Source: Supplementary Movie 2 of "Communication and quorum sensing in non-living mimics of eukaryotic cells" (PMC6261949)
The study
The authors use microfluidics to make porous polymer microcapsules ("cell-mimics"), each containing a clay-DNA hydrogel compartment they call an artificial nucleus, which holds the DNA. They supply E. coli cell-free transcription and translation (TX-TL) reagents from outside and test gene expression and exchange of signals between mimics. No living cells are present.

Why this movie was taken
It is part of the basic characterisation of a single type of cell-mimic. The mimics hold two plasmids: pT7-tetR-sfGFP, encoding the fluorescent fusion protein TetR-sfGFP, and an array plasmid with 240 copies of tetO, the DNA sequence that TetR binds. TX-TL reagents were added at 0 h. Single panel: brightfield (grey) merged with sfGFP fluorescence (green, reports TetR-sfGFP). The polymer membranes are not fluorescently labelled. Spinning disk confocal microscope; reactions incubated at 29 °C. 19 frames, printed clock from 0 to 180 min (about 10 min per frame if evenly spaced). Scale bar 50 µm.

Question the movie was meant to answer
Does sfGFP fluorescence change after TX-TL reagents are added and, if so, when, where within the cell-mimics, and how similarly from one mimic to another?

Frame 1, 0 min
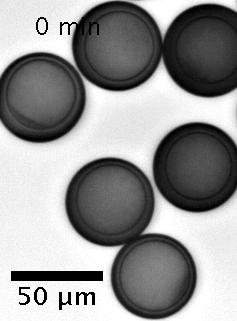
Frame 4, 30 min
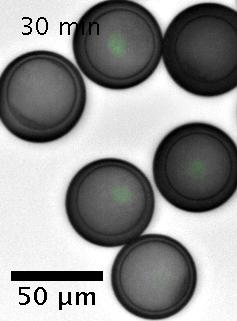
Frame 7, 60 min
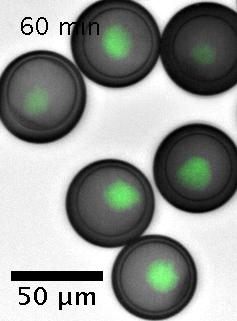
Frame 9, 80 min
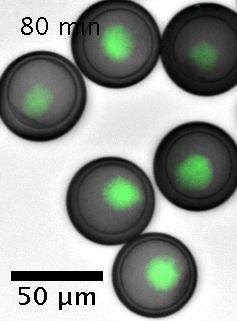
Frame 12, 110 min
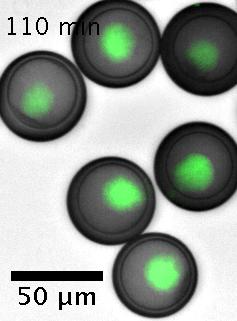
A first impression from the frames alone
Reporter appears as a filled patch and never as a peripheral ring, which may point to protein made inside the gel. Seen: each nucleus first shows a filled patch, and the margins become visible later; no hollow ring appears at any sampled time. Known: strong binding of a ligand arriving from outside a dense gel tends to label the margin first, unless diffusion is fast compared with binding or sites are few. Inference: a centre-first pattern favours translation in or near the DNA gel followed by local capture, rather than nuclei scavenging TetR-sfGFP from the bath. This bears on the unresolved question of whether each mimic expresses its own protein. A thicker gel centre, weak optical sectioning or fast penetration could also give a filled patch, and 10 min sampling could miss a brief ring.

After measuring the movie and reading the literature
Artificial nuclei light up as filled patches
In all six artificial cells the glowing protein fills the DNA gel from its first visible moment and no ring is seen, but this does not show it was made inside, because gels without the gene are also filled after two hours beside neighbours that make it.

What would decide this finding could not be run: no movie shows gene-free nuclei taking up the protein in the first minutes, and the published receiver images are late or coarse. The finding therefore rests on shape alone.

The shape is real. The artificial nuclei are clay-DNA gels, and 6 of 6 light up as filled patches. None of 51 radial profiles, 36 of them unclipped, has a centre below 0.95 of its brightest zone. Synthetic spheres show the limit: capture confined to the outer micrometre would have been seen, but a layer of about 3-4 um or more could look filled if sectioning is poor. Rims can be seen elsewhere in the paper, on membranes without PEG and in some GelRed-stained nuclei.

The later appearance of the margins is mostly a display effect in the three nuclei tested. The first three frames and the background are exactly zero, as a black-level cut would give. One fixed late shape raised through such a floor predicts most of the growth: left nucleus at 40 min, observed 6.5 px, floor model 6.8-7.7, no floor 13.7. The fit is not complete: in all three the early patch stays slightly narrower than predicted, and no single floor fits every frame. A weak real centre-first trend is not excluded.

The inference to synthesis inside the gel is not supported. In Fig. 2a, 3 of 3 receivers that hold the tetO array but no reporter gene are filled at 2 h; in Fig. 2b receivers appear as spots from 30 min. So a filled nucleus also arises when the protein, or perhaps its mRNA, comes from a neighbour. In mixtures of green and red producers the types cannot be told apart by colour, and the authors conclude that translation was likely not localised to the mimic of origin. Movie 3 repeats the filled onset in 4 of 4 nuclei but does not discriminate, since they carry the gene.

Some evidence points the other way. Ribosomes enter and are slightly enriched in many nuclei, producers at only 8-27 per droplet still fill, and surface DNA brushes hold translating ribosomes (PMC8023806). Local synthesis may well occur; this pattern cannot show it. Trapping on tetO could also make a brief rim that 10 min sampling missed.

Verdict: a true observation, already visible in Fig. 1d and Supp. Fig. 9, whose proposed meaning is undercut, though not excluded, by the paper's own sender-receiver experiments. Low interest.

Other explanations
1) First reader's: translation in the gel with local capture gives a centre-first patch. For: residual narrowing beyond the floor model in 3 of 3 nuclei tested; ribosomes slightly enriched in many nuclei; isolated producers retain product. Against: gene-free receivers are filled at 2 h; near-complete exchange in mixtures, with the authors concluding translation was likely not localised to the mimic of origin. Local production may occur; the patch does not diagnose it. About 13% as the cause of the shape.
2) Rim labelling hidden by poor sectioning or compression. For: in full projection a 2 um shell gives 0.92 and a 3 um shell 0.99. Against: 0.98-1.00 in unclipped profiles; rims are visible elsewhere in the paper, as TetR-sfGFP on un-PEGylated membranes and in some GelRed-stained nuclei. About 8%.
3) A ring shorter than 10 min. Against: no signal to frame 3 and filled at the first visible frame; trapped protein should keep a ring unless later protein fills it. Untested. About 4%.
4) Sender mRNA entering receivers and being translated there would also fill them from inside. The paper says mRNA is likely released but short-lived. Not excluded; it still would not show that each mimic uses its own gene.

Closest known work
PMC6261949 (source, opened): nearest. Same mimics; gene-free receivers fill with neighbours' product. It does not discuss ring versus patch; all that is left as new is the absence of a ring in 6 nuclei and the display-floor account of the widening. PMC8023806 (opened in passages): surface DNA brushes accumulate ribosomes and nascent protein, so translation inside dense DNA is feasible; differs in planar geometry and direct tests. PMC7896003 (abstract only): diffusivity from penetration profiles in hydrogels, with non-binding dextrans. PMC7039859 (abstract only): PEGDA/DNA gel for cell-free synthesis. Four searches gave no paper on ring versus filled capture in DNA gels; that is a limited search.

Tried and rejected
Real outward spread as the main cause of widening: mostly explained by a display floor, residual left open. Per-frame regressions for a single floor: no common value, used only qualitatively. Late dips in the bottom and mid nuclei, and 3 of 27 Movie 3 profiles: all clipped. Movie 3 as a control: rejected, its nuclei carry the gene. Rims in Fig. 2b receivers: resolution too low. My first draft said the only dips were in clipped areas; dips of 2-3% also occur unclipped, too small to be a ring.

